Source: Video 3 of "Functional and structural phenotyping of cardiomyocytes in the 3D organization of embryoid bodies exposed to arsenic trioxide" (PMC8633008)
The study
The authors differentiate R1 mouse embryonic stem cells into embryoid bodies (EBs), 3D multicellular masses that include spontaneously contracting, perinatal-like cardiomyocytes among other cell types. On day 15 they add arsenic trioxide (ATO) at 0.1, 0.5 or 1.0 µM, or the NaOH vehicle as control, for 72 h, and then examine cardiomyocyte function and structure.

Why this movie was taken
It is the example recording for 0.5 µM ATO, on day 18; companion videos show the control and the other two doses. Live EBs on a gelatin-coated glass-bottom dish were filmed at 37 °C and 5% CO2 in a Nikon BioStation IM and saved as video with screen-capture software. Single greyscale transmitted-light view, with no fluorescent marker. In such videos the authors tracked 12 points on cardiomyocytes to calculate movement. No clock or scale bar is shown, the frame interval is not stated, and many frames in the file are repeats.

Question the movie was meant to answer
How do cardiomyocytes in the EB move after 72 h in 0.5 µM ATO, in rhythm, speed and extent?

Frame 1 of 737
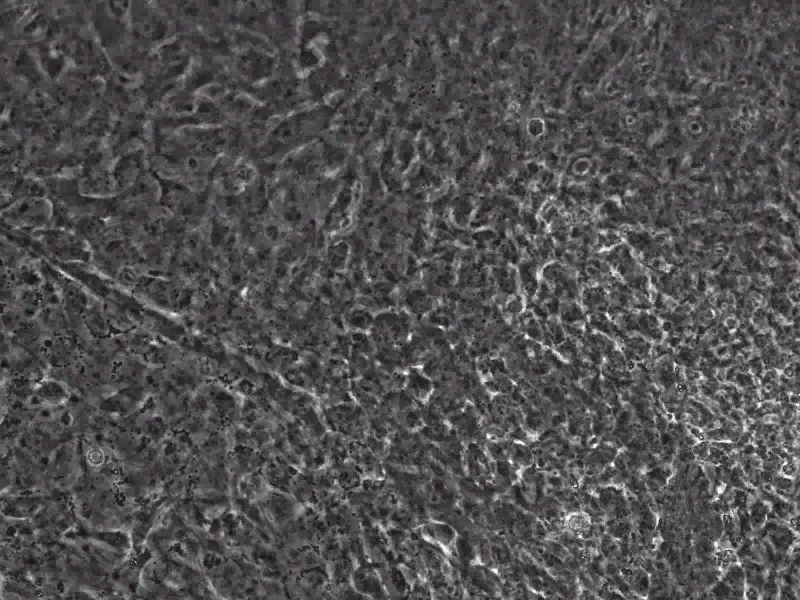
The embryoid body has attached and spread into a continuous multilayered tissue in which beating cardiomyocytes sit among other cell types that they must pull against. Its crowded part, where small cells pack tightly with bright, refractile borders, grades into a thinner outgrowth of broader, flatter cells, crossed by a long, straight strand that could be a bundle of aligned cells or a fold under tension. Small dark granules, possibly lipid droplets or vesicles, cluster in cells near the strand, and a few rounded bodies may be loose or dying cells; neither can be pinned on arsenic from this view.

In cardiomyocytes generally, pacemaker-like cells depolarise spontaneously, gap junctions spread the action potential, and calcium entry with release from internal stores drives sarcomere shortening. Neighbours that cannot contract are tugged passively. Arsenic trioxide is known from other work to disturb hERG trafficking, calcium handling and redox balance, so 72 h at 0.5 µM could alter rhythm, speed or extent of shortening.

The tissue is still a cohesive sheet without obvious widespread detachment. Without a label, cardiomyocytes cannot be identified by shape, and one frame cannot show whether they are contracted or relaxed; rhythmic displacement in later frames will have to reveal them.

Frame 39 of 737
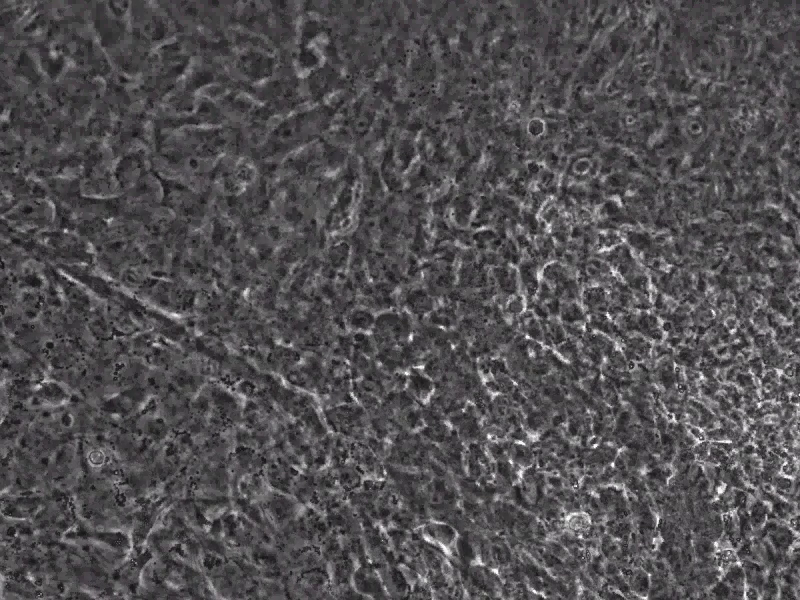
The cardiomyocytes in the crowded part of the embryoid body beat four times, shortening at frames 7, 17, 27 and 37 and recovering between. Each time cell borders there shift and distort and a large bright-edged cell at the lower margin turns narrower and more slanted; within two to four frames the cells are back in nearly their resting arrangement. Such fast, reversible deformation, repeated about every 10 frames, fits cardiomyocytes shortening and relaxing as calcium rises and is cleared, with elastic recoil of attached neighbours probably helping. Crawling or death would neither reverse nor repeat so neatly.

Surrounding tissue is drawn in toward the lower part of the crowded area, where a rounded body barely moves, so the whole dish did not move. At frame 29, just after the third pull ends, the outer end of the strand shifts the other way, beyond its resting position. Recoil may contribute, but a second contractile group lying out there is probable. Repeated frames make the spacing a frame count, not a heart rate.

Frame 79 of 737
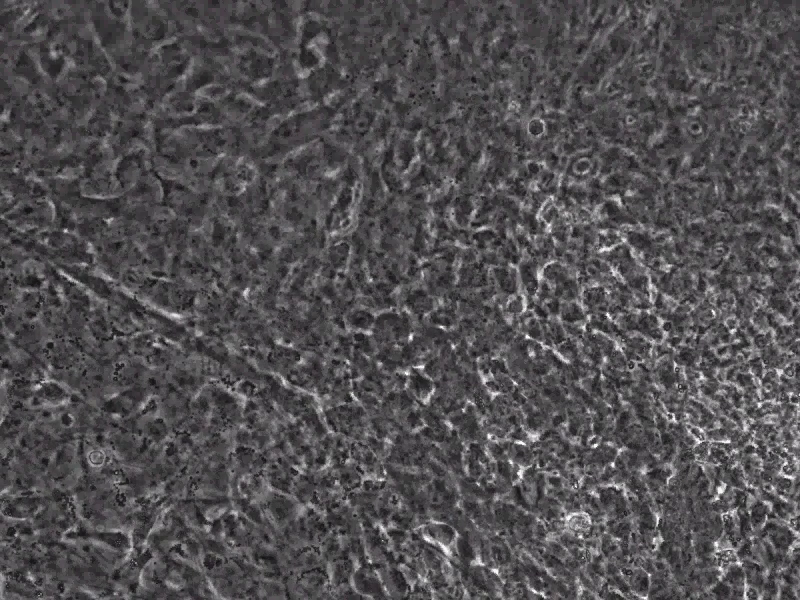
The cardiomyocytes keep beating at much the same pace, with pulls at frames 45, 55, 67 and 77 and slack tissue between them and again at 79. Borders in the crowded region shift relative to one another and the large cell at its lower margin narrows and slants each time. The weaker deformation at 55 was probably caught partway through a beat, since the pulls at 67 and 77 are as full as the first ones.

The same cells deform in much the same way on each beat, so the force probably comes from the same contractile group, pulling on neighbours that then spring back. Motion also has an order here: the thinner outgrowth shifts slightly away from the crowded tissue at 43, the crowded tissue pulls in at 45, and the outer end of the strand moves outward at 47. Excitation spreading between contractile areas would do this, though passive tugging is not excluded.

Pulls lie 8 to 12 frames apart, and repeated frames could cause some of that scatter. The cells can still contract and relax after 0.5 µM arsenic; whether their rhythm is altered remains open.

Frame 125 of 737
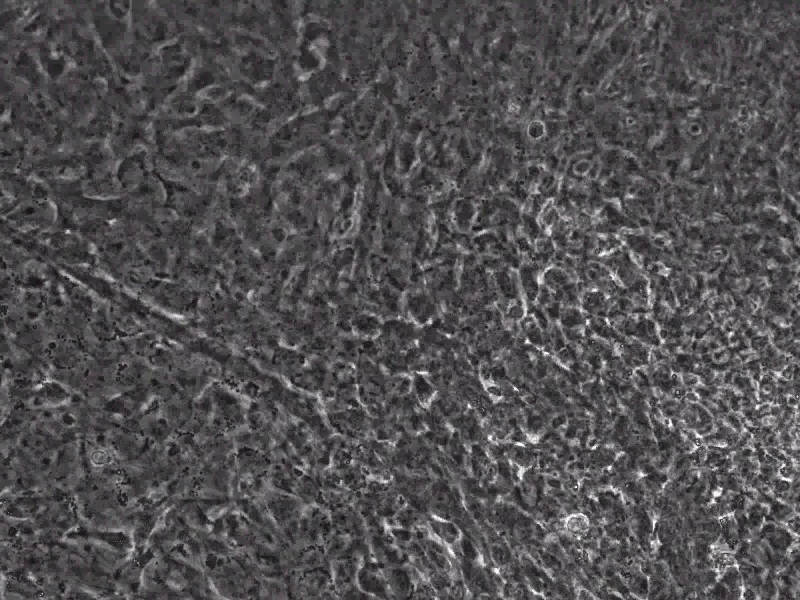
The cardiomyocytes go on contracting repeatedly. The crowded tissue is pulled at frames 85 to 87, at 101, at 117 and at 125, and lies slack between. The large cell at its lower margin follows this sequence, turning narrower and more slanted, then broadening as tension falls. The cycles show that these cells still clear calcium and relax after 0.5 µM arsenic.

The tissue is slack from 119 to 123, so 117 and 125 are two beats only eight frames apart, not one prolonged contraction. The two wider gaps, 15 to 16 frames, each contain a stretch of nearly unchanged repeated frames in which a short beat could be hidden. The strand end shifts outward at 89 to 91 without a new crowded pull being caught, and again at 119 after the pull at 117. Irregular beating is therefore possible but not shown.

At frame 125, borders between the crowded cells and the strand are also rearranged and the strand itself is dragged toward the crowded tissue, so the pull reaches far. Whether excitation spreads there or neighbours are dragged passively is unclear.

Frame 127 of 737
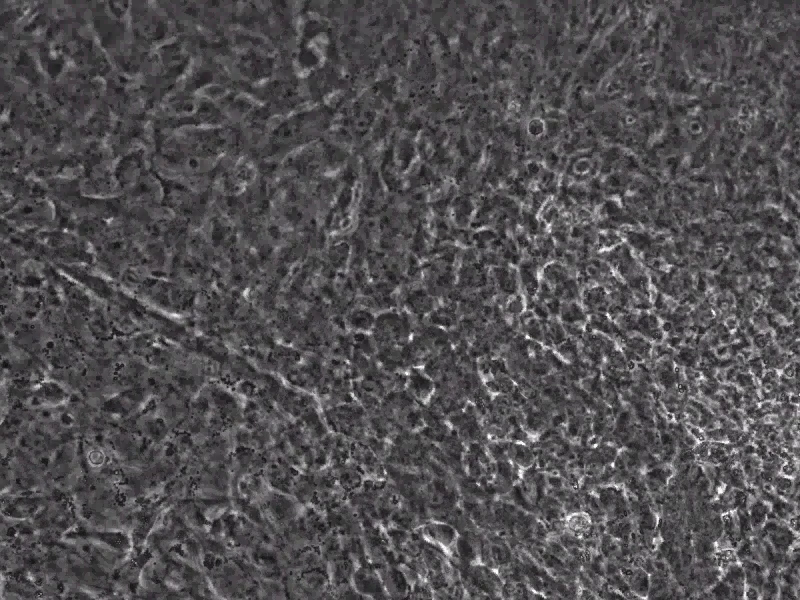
The cardiomyocytes let go: over just two frames, tension falls and the tissue springs back toward its resting arrangement. The large cell at the crowded area's lower margin broadens again, a dark cell between it and the strand opens from a pinched wedge, and borders blurred by the pull sharpen into closed outlines. Relaxation this fast in frame terms probably reflects calcium being pumped back into stores and extruded, with stretched neighbours and matrix adding recoil. Real speed cannot be read without a frame interval.

A release this quick leaves room for separate beats only eight frames apart, as those at 117 and 125 were.

Elongated cells up toward the thinner outgrowth also tilt back, supporting a wide mechanical reach. Rounded bodies shift only slightly and not all the same way, favouring tissue recoil over dish movement. Nothing here isolates an arsenic effect.

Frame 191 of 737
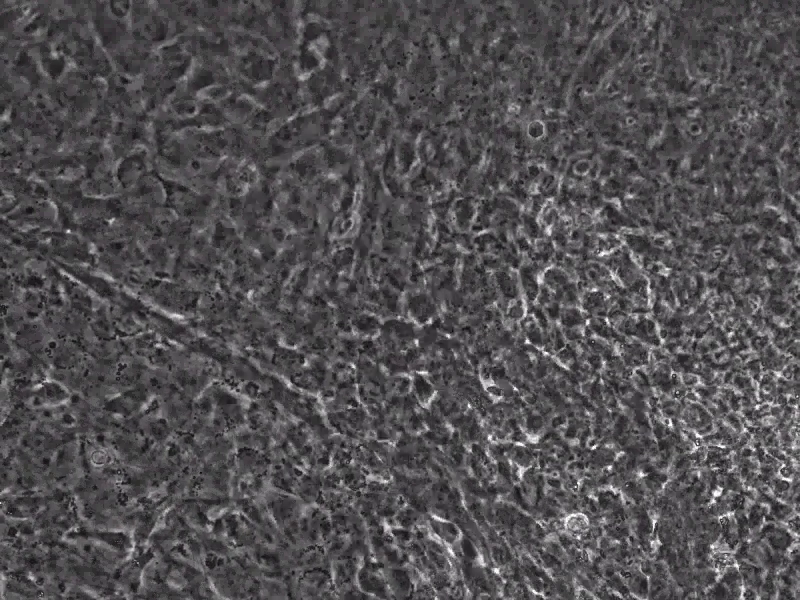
The cardiomyocytes keep cycling between shortening and release. The crowded tissue is pulled at frames 135, 149 to 151, 165, 181 and 191 and slack between, with 135 and 165 caught at about two thirds of the full deformation. The same large marginal cell narrows and slants with the fuller pulls, and the dark cell near the strand closes to a wedge. Such repeatable deformation suggests one stable contractile group, probably coupled by gap junctions, activated along much the same route on each beat.

Marginal cells shift toward the crowded tissue, while a rounded body inside moves least, as expected at the centre of a converging pull. At 139 and 153, just after two of these pulls, the strand's outer end is displaced outward past its resting place while the crowded tissue lies slack, which again points to a second source beyond it.

The tissue is slack from 185 to 189, so 181 and 191 are separate beats. Spacings run from about 10 to 16 frames, but the wider gaps hold repeated frames that could hide a beat, so this unevenness does not show arrhythmia. There is no obvious loss of contraction extent.

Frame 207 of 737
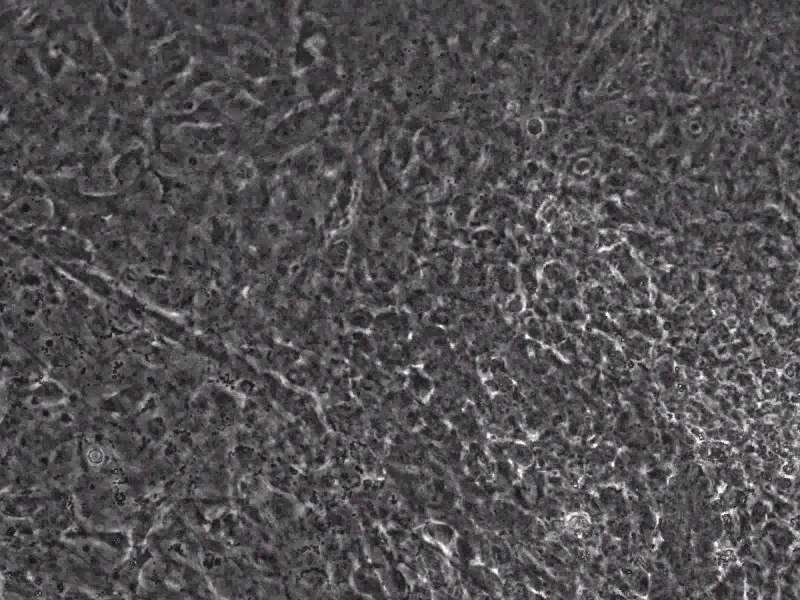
The cardiomyocytes complete another full beat. The crowded tissue is pulled at frame 191, letting go by 193 and slack at 195; it is pulled again from 199, most fully at 201, and slack from 203 to 207. The large marginal cell broadens, narrows and broadens again, while the dark cell near the strand opens, closes to a wedge and reopens.

The pulls at 181, 191 and 201 lie 10 frames apart, the same spacing as the first four beats of the recording, so beating has neither quickened nor slowed in frame terms. At 207 the thinner outgrowth shifts slightly away from the crowded tissue, the same movement that came just before the pulls at 27, 37, 45 and 135, so another beat may be starting.

The similar return to both states suggests that calcium cycling still supports shortening and relaxation after 0.5 µM arsenic, with no fading between these beats. The control is needed to judge rate.

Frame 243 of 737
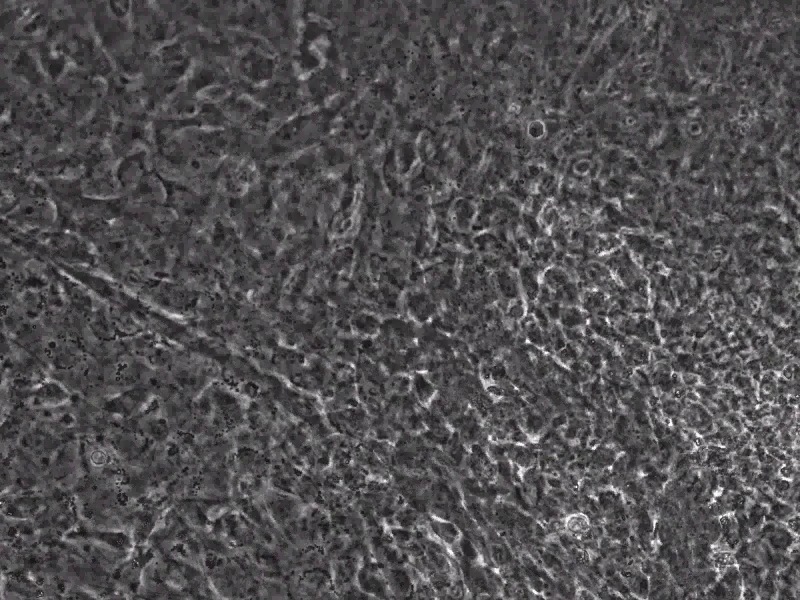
The cardiomyocytes keep beating through this interval rather than resting. The crowded tissue is pulled at frame 217, partly pulled at 233 and pulled again at 241 to 243, when the large marginal cell is narrow and slanted, the dark cell near the strand is pinched toward a wedge, and borders between them are distorted. The strand's outer end shifts outward at 235 to 237, after the pull at 233.

The visible pulls are 16, 16 and about 9 frames apart. Both wider gaps contain a run of almost identical repeated frames, near 209 to 215 and 225 to 231, long enough to hide a whole beat. The outgrowth makes its small pre-beat shift at 207 and again at 223, just before those runs, so a beat every 8 to 10 frames is the likelier reading. A skipped beat, from late pacemaker firing or failed spread, remains possible.

The pull at 243 resembles earlier ones, so the same contractile group is probably still excitable and coupled, with no clear loss of extent. Nothing here shows that arsenic altered the rhythm.

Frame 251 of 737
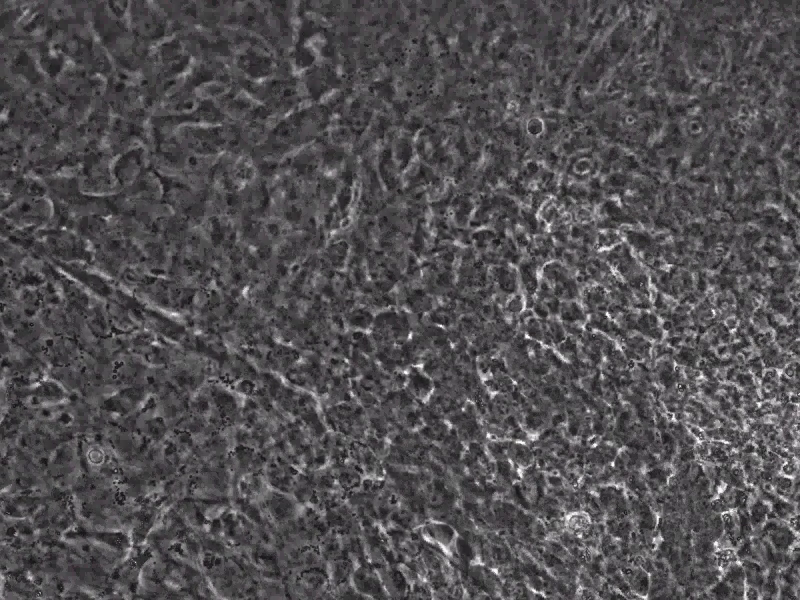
The cardiomyocytes release the contraction almost at once, then rest. Between frames 243 and 244 the large marginal cell broadens from its narrow, slanted shape, the dark cell near the strand reopens, and the smeared borders between them sharpen. Only slight settling follows, and the crowded tissue stays slack in the views from 245 to 251.

Because the tissue was still slack at 239, this whole pull spans fewer than six frames, which fits a brief twitch rather than a sustained contracture. The cells therefore probably cleared their calcium promptly, with elastic recoil from stretched neighbours completing the return; neither contribution can be separated here. Most of the release falls in a single frame step, but repeated or skipped frames could make it look more abrupt than it was.

The return to the familiar resting arrangement gives no sign of residual tension after 0.5 µM arsenic. By 251 the thinner outgrowth and the strand's outer end are already shifting away from the crowded tissue, the movement that came before earlier pulls, so the next beat is probably beginning about eight frames after this one.

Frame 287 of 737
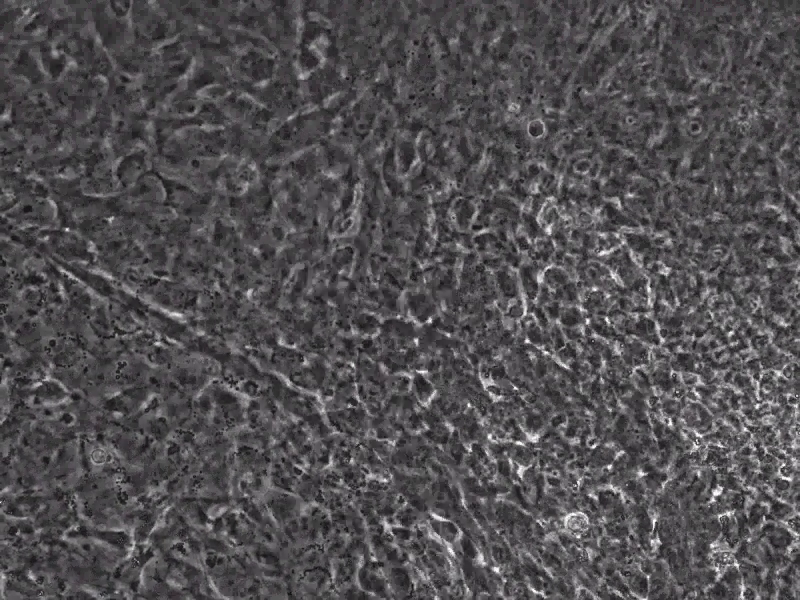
The cardiomyocytes contract several more times. The strand's outer end is displaced outward at frames 253 to 255, the crowded tissue is partly pulled at 263, the strand end moves out again at 271, and the crowded tissue is partly pulled at 277 and strongly at 287. Between these the large marginal cell is broad and the tissue slack.

Visible crowded pulls are 20, 14 and 10 frames apart. However, the outgrowth shift and outward strand movement that flank earlier beats also occur at 251 to 255 and 267 to 271, so beats near 252 and 269 were probably missed between distinct images. Counting them gives a spacing of about 8 to 11 frames, as before, so neither slower pacemaker firing nor failed spread need be invoked.

The pull at 287 distorts the tissue more widely than those at 263 and 277, with flattened borders between the crowded area and the strand; those two were probably caught partway through a beat rather than being weaker. Contraction persists after 0.5 µM arsenic.

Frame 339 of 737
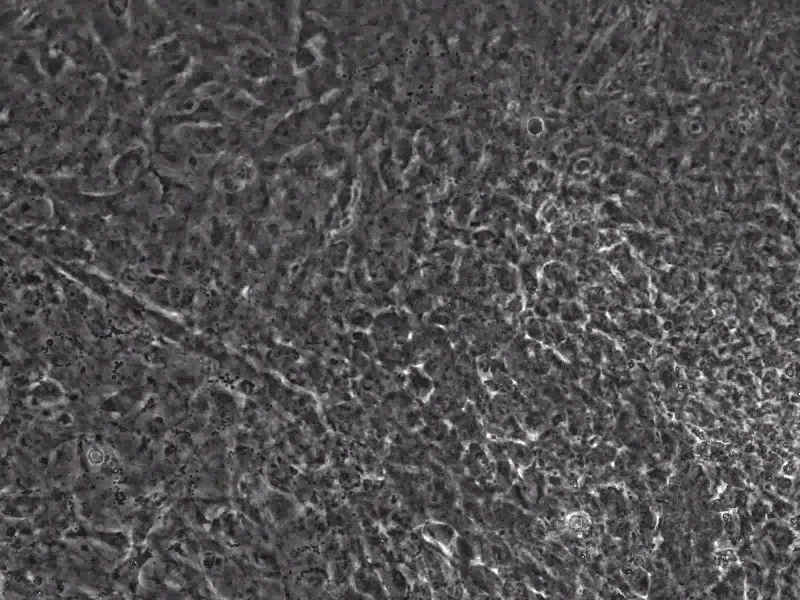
The cardiomyocytes keep beating, with the crowded tissue pulled at frames 287, 295 to 297, 307, 321 and, partly, 331, and slack between and at 339. The large marginal cell narrows and slants with the fuller pulls, then broadens, so these cells can still shorten and relax. The similar distortion at 297, 307 and 321 gives no sign of fading force.

The tissue is slack at 291 to 293, so 287 and 297 are two beats. Pulls lie 10, 10, 14 and 10 frames apart, and the one wider gap contains nearly unchanged repeated frames from 313 to 317. Pacemaker firing therefore looks close to steady, with that gap either one late beat or a stretched interval.

Rounded bodies on the strand side and above move toward the crowded tissue during a pull, while the one inside barely moves, which suggests that the active cells lie in or near that tissue and tug neighbours inward. The strand's outer end swings outward at 289, 309 and 333, soon after three of these pulls, so tissue beyond it probably contracts slightly later.

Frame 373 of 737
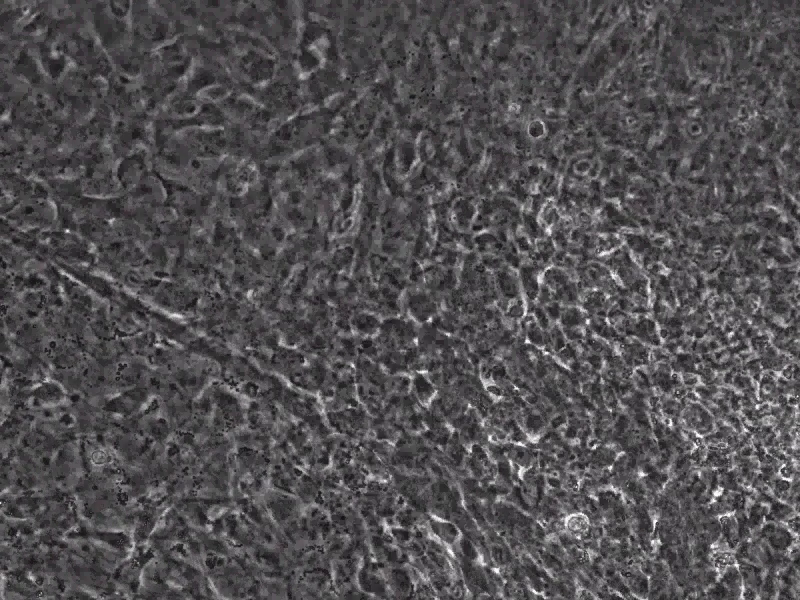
The cardiomyocytes beat through this interval without an evident rest. The outgrowth makes its pre-beat shift at frame 339 and a trace of pull remains in the crowded tissue at 341. The crowded tissue is clearly pulled at 351 and fully at 373, when the large marginal cell is narrow and slanted, the dark cell near the strand is pinched, and borders are distorted up into the thinner outgrowth.

The strand's outer end moves outward at 353, just after the pull at 351, and again at 367, following another outgrowth shift at 359. That pattern suggests a further beat between 359 and 367 whose crowded pull was not captured. With it, beats fall roughly 10 to 12 frames apart; without it, the gap from 351 to 373 would be a missed beat.

The rounded bodies above and on the strand side again shift slightly inward while the one inside hardly moves, supporting the same contractile source. The pull at 373 shows little loss of extent, and nothing here assigns a rhythm change to arsenic.

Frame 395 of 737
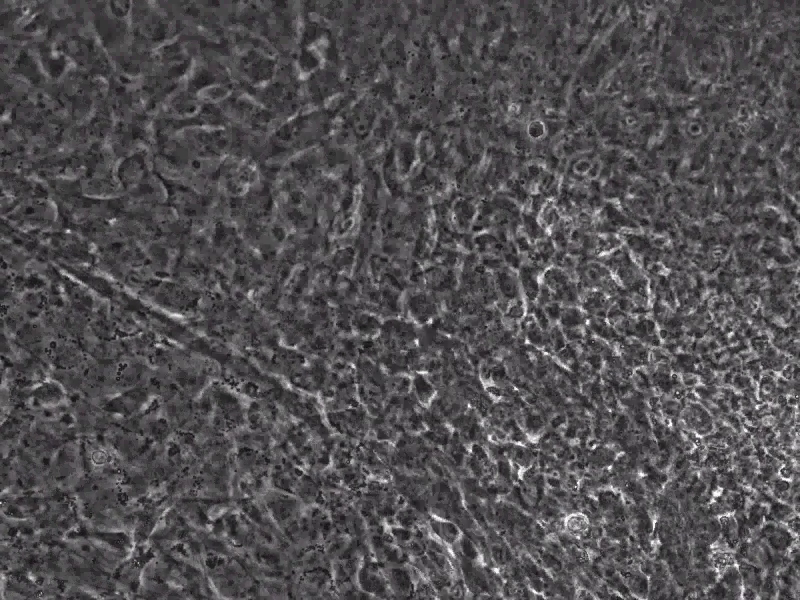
The cardiomyocytes continue with closely spaced beats. The crowded tissue is pulled at frames 373, 385 and 395 and slack in the views between, with the large marginal cell narrowing and broadening each time. The pulls are 10 to 12 frames apart, much as at the start of the recording and from 181 to 201, so the pacemaker cells probably keep much the same firing rate throughout rather than firing in bursts.

The beat at 385 again shows the order seen earlier: the thinner outgrowth shifts away at 383, the crowded tissue pulls in at 385, and the strand's outer end moves outward at 387. Spread of excitation across the tissue is a likely explanation, although stretch and recoil could contribute.

Each pull has gone within four frames, so calcium clearance and recoil keep pace even in quick succession, and the distortion at 395 is at least as full as that at 373, with no fading. Repeated frames still make this spacing a frame count, not a heart rate, and without matched timing from the control no arsenic effect can be assigned.

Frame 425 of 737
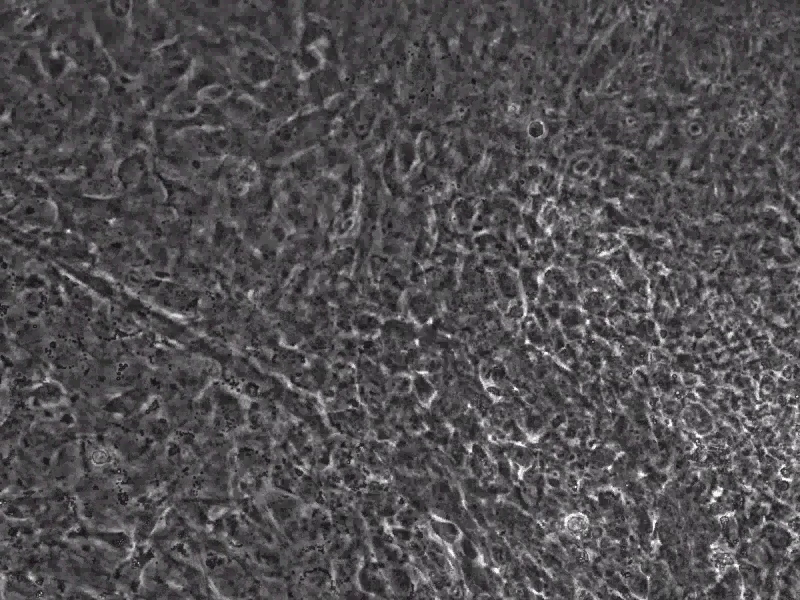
The cardiomyocytes carry on without a skipped beat. The crowded tissue is pulled at frames 395, 405, 415 and 425 and slack in between, and by 425 the large marginal cell is narrow and slanted again. The deformation at 415 is only about two fifths as large as the others, most likely because that beat was caught partway through its rise or release.

Counting from 373, six pulls now come 10 to 12 frames apart, which supports steady pacemaker firing. A failed impulse or a refractory pause is not needed to explain this stretch.

The tissue takes up nearly the same pulled arrangement at 425 as at 395 and 405, so the extent of shortening is preserved. Small differences beside the strand may reflect a slightly different phase of contraction.

